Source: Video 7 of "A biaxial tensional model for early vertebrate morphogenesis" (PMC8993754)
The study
The authors build a simple two-dimensional mechanical model of early vertebrate body and head formation, with forces acting along lines in the tissue, and compare its simulated shapes with time-lapse films of living chicken embryos.

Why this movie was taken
It is the living counterpart to the simulations of the ear region. It shows the presumptive ear territory of a chicken embryo in time-lapse on a Nikon Eclipse microscope at 10X. It is a single greyscale view; no fluorescent marker, genetic change or treatment is mentioned, so brightness should not be read as a molecular signal. The paper places early ear stages around the end of day 2 of development, but the exact stage of this embryo is not given. From the paper's description of the matching figure, the neural tube (dorsal) side appears to be towards the top and the ventral side towards the bottom; which side is anterior is not stated. There are 49 frames; frame interval, total duration and scale are not given, and no clock or scale bar is visible in the two frames checked.

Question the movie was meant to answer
How do the tissue surface and the cells of the presumptive ear region change over time?

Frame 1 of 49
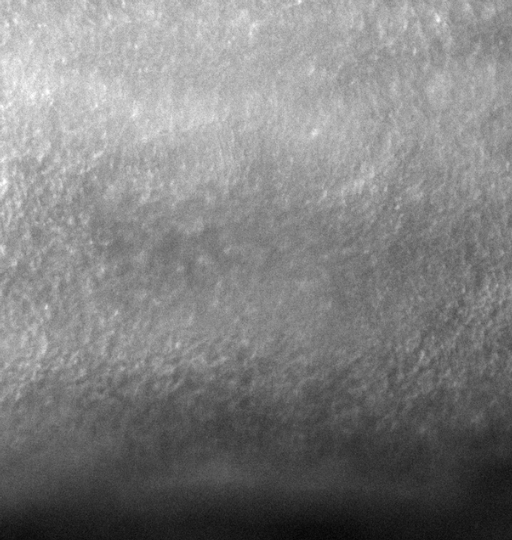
The ear of a chicken embryo begins as a patch of surface ectoderm beside the hindbrain, and this movie follows that patch in living tissue. In other chick work, FGF from underlying mesoderm and Wnt from the neural tube direct this ectoderm to become the otic placode, whose cells elongate into a thick pseudostratified sheet. The sheet then bends into a cup: basal actin is cleared first, letting the cell bases expand, and actomyosin later constricts the apices. Loose mesenchyme, including neural crest, lies beneath. The film asks how the surface and its cells move as the ear forms, and whether tension along lines in the tissue could account for its shape; it cannot show molecules or force directly.

At the start, the territory is still a broad, continuous sheet with no clear pit, rim or closed vesicle. Fine grain, probably cell outlines and cells just beneath the surface, covers most of it. A smoother, slightly darker central area lies between coarser-grained tissue on the flanks and ventrally, and may be the future placode or a shallow dip, though shading and focus could also produce it. Ventrally the grain fades into dark blur, probably where the embryo's flank curves out of focus.

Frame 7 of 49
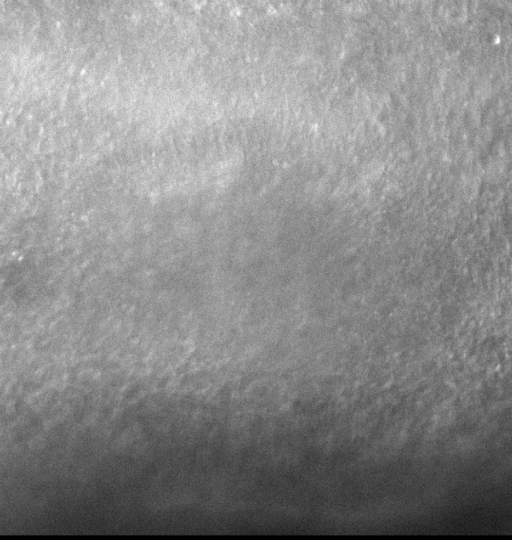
The presumptive ear ectoderm is narrowing along the embryo's long axis, although it has not yet formed a cup. Grain on both flanks moves toward the centre of the territory, shortening it by about 8% from frame 1 to 7, while the ventral grain shifts slightly further ventrally. Because the flanks move in opposite directions, drift cannot explain it, and ectoderm beside the neural tube shortens far less (about 2%), so a change in magnification is unlikely. In Xenopus, otic precursors gather by directed movement as the placode assembles (PMC5155537); here crawling, cell rearrangement or pulling by neighbouring tissue would look alike.

The centre also loses much of its mottled grain and reads as a smoother field. A thickening, tightly packed placode would hide the loose mesenchyme beneath it, but one flank softens too, so focus probably contributes. Near the dorsal side a faint curved edge becomes easier to see. A short ridge on the other side of the centre shows in frames 1 to 3, then blurs. Neither makes a rim or pit, so invagination is not yet shown.

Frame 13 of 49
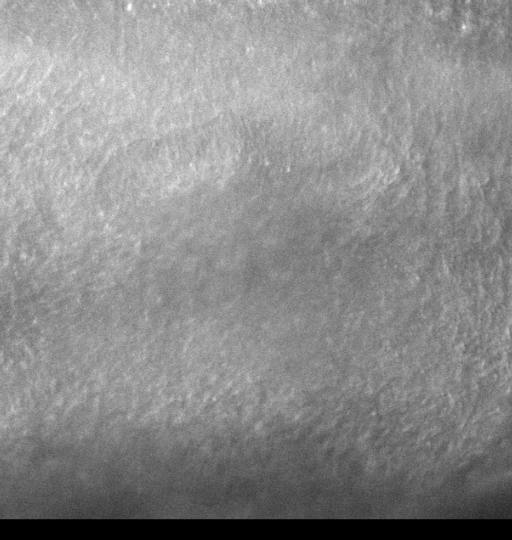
The otic sheet is probably starting to bend along its dorsal border. The faint edge noted earlier persists and lengthens into an arc that curls ventrally at one end, clearest around frame 11. The short ridge on the other side of the smooth centre sharpens again, so the two now partly outline it dorsally. This fits a placode beginning to fold at its margin, with basal expansion and later apical constriction as likely drivers, though neither is visible. The ventral side has no matching lip, so this is not yet a cup.

The surrounding ectoderm keeps narrowing along the embryo's axis, by about 6%, and now also lengthens dorsoventrally by about 10%, most strongly on the ventral side. Loss in one direction and gain in the other suggests convergence and extension of the sheet rather than growth in all directions. The flank rolling into view could add to the dorsoventral part, but would not bring the two flanks together. Beside the second ridge, grain lines up into dorsoventral streaks, perhaps cells or fine folds aligned by this deformation.

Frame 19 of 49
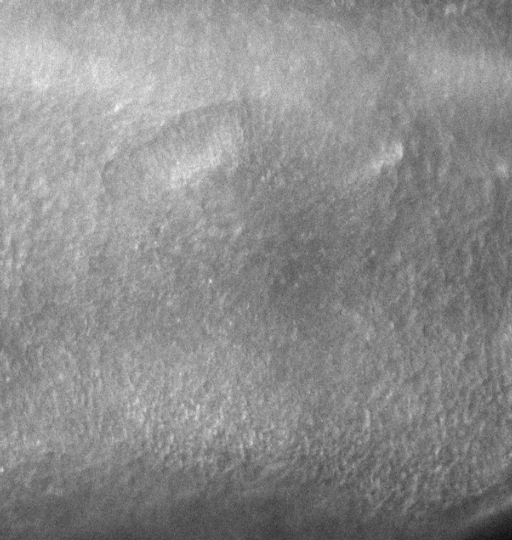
The otic sheet is folding more sharply along its dorsal border. The first ridge now has a crisp, continuous arc with a bright slope on its ventral side, and the second contracts from a diffuse curve into a compact, steep-looking fold. Both sharpen gradually, as expected if the margin is bending inward under continuing basal expansion or apical constriction, which remain guesses here. Still no ventral lip joins them, so the cup is open and lopsided at most.

The ectoderm around the folds keeps lengthening dorsoventrally, by roughly 11%, the strongest stretch so far, and its flanks go on closing in by about 5%. The band beside the neural tube does not narrow, so convergence is concentrated at and below the level of the future ear. The ventral grain, oblique at first, is turning toward the dorsoventral direction, as passive stretch or active cell alignment would do. Fine grain returns around a darker centre, weakening the idea that smoothness alone marks the placode; the darkness may be a shallow dip or shading.

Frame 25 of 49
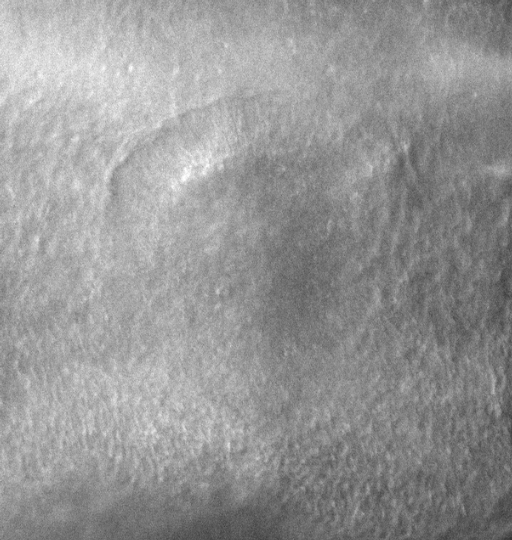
The otic sheet continues to fold, and the first dorsal lip is now the best evidence of a cup forming. Its rim sharpens and lengthens in both directions, hooking ventrally at one end and reaching further toward the second fold at the other. Fine streaks cross the slope inside the rim, perhaps tall placode cells seen obliquely or small wrinkles in the bending sheet. Beyond this slope, the dark centre becomes more distinct and stretches dorsoventrally, as a deepening hollow might, although shading remains possible. The second fold does not keep tightening: its bright ridge fades by frame 22, and a narrow crease with dorsoventral streaks replaces it, so its compact look at frame 19 was passing.

The sheet outside the folds keeps changing shape at an undiminished pace. Ventral grain moves ventrally about as far as in the previous interval, and both flanks close in again, narrowing the territory by about 8%. The ventral grain now lies within about 10 degrees of the dorsoventral axis, compared with about 35 degrees at the start. Although its sharpness fluctuates, the turn is gradual and probably reflects real alignment. No ventral lip closes the cup.

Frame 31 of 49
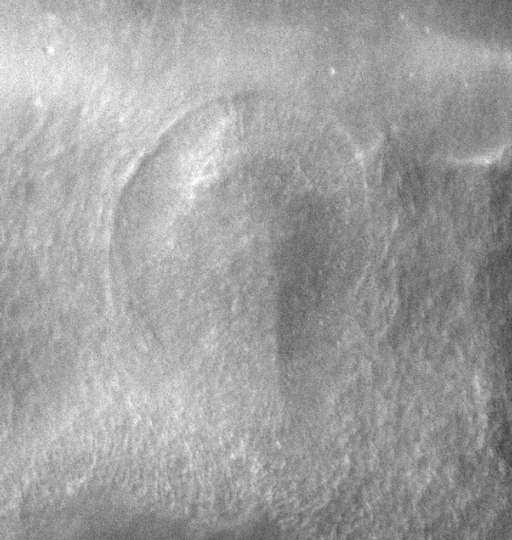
The otic sheet is now rounding into a cup, as bending spreads from the dorsal lip down both sides. The first lip lengthens steadily: a faint ventral extension around frames 26 to 28 becomes a clear curved rim, while the bright slope inside it turns more dorsoventral. On the opposite side, a thin arc emerges by about frames 29 to 31 just inside the earlier crease and faces the first rim. The second fold therefore now looks like part of the same circular margin. A short oblique crease below the first lip hints that the rim is starting to curve inward ventrally, but the ventral side and a small dorsal gap remain open.

Progressive recruitment of placode cells into bending could explain this spread; a focus change alone is less likely to build such a coherent outline. The ectoderm outside still converges from both flanks, by about 7% beside the cup and 11% ventral to it, but hardly at all beside the neural tube. That uneven narrowing should draw the ventral part of the territory into a taper. The dark central strip has a straight edge that could belong to a hollow or to shading.

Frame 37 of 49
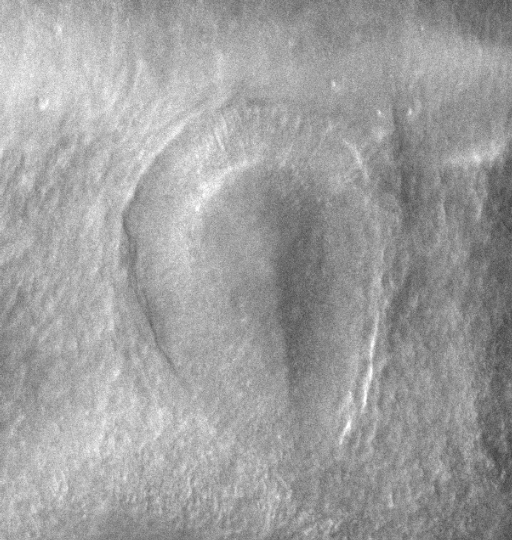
The otic placode is now an unmistakable cup, with folded walls running ventrally along both sides toward each other. The short oblique crease noted earlier joins the first rim, and by frames 36 to 37 they form one crisp edge angling inward. The opposite wall extends from frame 34 as a sharp ridge. Together they outline a tapering horseshoe, still open ventrally. The mouth has not clearly narrowed across its middle, so this is mainly the fold spreading along the margin, not closure.

An inner arc, barely traceable before, becomes clear at frame 34 and persists, separating the sloping dorsal wall from a smoother floor. Radial streaks on that wall are probably tall placode cells or fine wrinkles, as apical constriction could produce. The arc's abrupt sharpening suggests a focus shift helped reveal it, but the later rim growth is progressive.

Outside the cup the flanks still converge, though dorsoventral lengthening has slowed to about 2%. Beyond the opposite wall, the ectoderm develops dorsoventral furrows, perhaps buckling as it shortens along the embryo's axis. The dark central strip now tilts and tapers with the cup, so it may partly reflect a real trough.

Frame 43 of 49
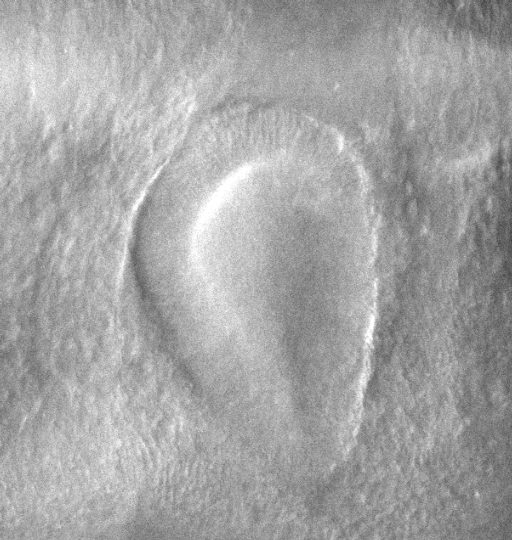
The otic cup is probably deepening more than it is closing: its wall and floor become sharply distinct while the outer rim narrows only slightly, by roughly 5%. The inner arc, patchy at frame 37, brightens and lengthens ventrally step by step, then continues as a faint oblique band roughly parallel to the first rim. It probably marks the bend where a steepening wall meets the floor, or the cavity's edge seen through an overhanging lip. Such gradual growth makes a focus shift a weaker explanation than at frame 34, though shading cannot measure depth.

The opposite wall joins its broken ridges into one rim, and by frames 42 to 43 this meets the dorsal margin, largely closing the dorsal gap. Short radial streaks line the dorsal wall more evenly, as tall cells arranged around a hollow might. The ventral ends lean slightly closer but remain apart. The flanks still close in by about 5%, but the sheet outside no longer lengthens dorsoventrally. The dark central strip keeps its straight edge toward the first rim and begins to merge with the shaded opposite half of the floor, as a lit slope facing a shaded one would.

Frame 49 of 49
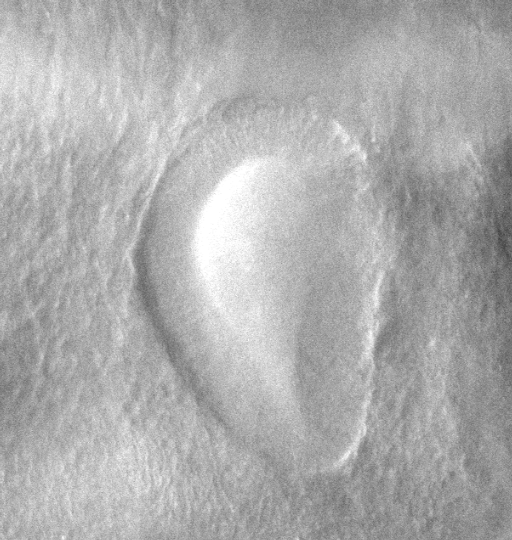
The otic cup finishes the movie with a rim that almost encircles it, as folding reaches the ventral side that had stayed open. The first rim extends step by step toward the ventral tip, while the opposite wall hooks around to meet it, leaving only a faint, narrow break. The rim's width across the middle hardly changes, so placode cells farther along the margin are probably joining the fold, rather than the lips drawing shut. The cup is still open, with no sign of a pinched-off vesicle.

Convergence of the surrounding ectoderm has almost stopped, at about 1%. The last rim extension therefore proceeds with little further narrowing outside, so it may depend more on bending within the placode. Inside, the bright arc keeps its position but widens into a broad crescent and extends ventrally, consistent with the wall-floor bend growing steeper, though its brightest part is saturated, which may exaggerate the width. The dark strip has merged with the opposite half, leaving one straight edge that sharpens toward the ventral tip, possibly the line of a real groove. The opposite wall turns ragged from about frame 47, through reshaping or focus. The tapered outline fits anisotropic tension, but does not prove it.

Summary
The otic cup forms when a patch of ectoderm beside the hindbrain thickens and bends inward. In other chick work, basal actin loss and cell-base expansion come first, followed by actomyosin constriction of the apices (PMC4322616); neither is visible here. Times are frame numbers, as no interval is given.

At frame 1 the territory is a grainy sheet without a rim. From the start until about frame 43, ectoderm on both flanks converges along the embryo's axis, to roughly six-tenths of its original spread at ear level; mainly between frames 7 and 31 it also lengthens dorsoventrally. By about frames 7 to 13 faint dorsal arcs partly outline a smoother centre. The first dorsal lip is crisp by frame 25, and by frame 31 bending has spread down both sides. At frame 37 the walls form a horseshoe open ventrally. The inner arc then strengthens, probably marking the bend between wall and floor. By frame 49 the rim is a ventrally tapering teardrop with only a faint break. The mouth narrows by only about 6 to 10% from frame 37 onward, so the fold mainly spreads along the margin. No closed vesicle forms.

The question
The movie answers the question clearly for the surface and only partly for the cells. The surface changes from a sheet (frame 1) to a dorsal fold (frames 13 to 25), a horseshoe (frame 37) and a nearly ringed, tapered cup (frame 49), while the ectoderm around it converges and extends. Depth is inferred from shading, and focus changes contribute to some details, such as the abrupt sharpening of the inner arc at frame 34.

Groups of grain can be followed, but not individual cells. Fine streaks on the dorsal wall (frames 25 to 43) may be tall placode cells or wrinkles, so constriction, division and rearrangement remain unresolved. The tapered outline fits anisotropic tension, but forces were not measured.

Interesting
First, narrowing is strong at ear level and ventrally but slight beside the neural tube, and almost stops after frame 43. The paper's Video 6 simulation, in which a boundary line contracts, likewise pinches the ear territory ventrally into a pear. I am confident of the convergence, less of the dorsoventral lengthening, because the head turning could roll the flank into view. The cause could be line tension, cell intercalation or pull from the invaginating placode. Membrane labelling, and laser cuts in two directions, would help separate these.

Second, folding starts dorsally and reaches the ventral margin last. Placode cells may acquire bending competence in sequence, perhaps nearest neural-tube signals first. I am confident of the visible order, but not of the cause. Live myosin and membrane reporters, with local Wnt or FGF inhibition, could test it. The first rim's corner shifts ventrally from frame 25 to 49, and grain just outside it travels most of the way with it, so it is probably carried by moving tissue rather than purely a travelling fold front; photoconverting cells there would tell.

Third, grain ventral to the cup turns from oblique (about 35 degrees off the dorsoventral axis at frame 1) to nearly dorsoventral by frame 25, and dorsoventral furrows later appear beside the cup. This fits stretching and buckling of a converging sheet, though underlying mesenchyme and focus could contribute, so confidence is moderate. Membrane labelling would show whether cells elongate or rearrange.

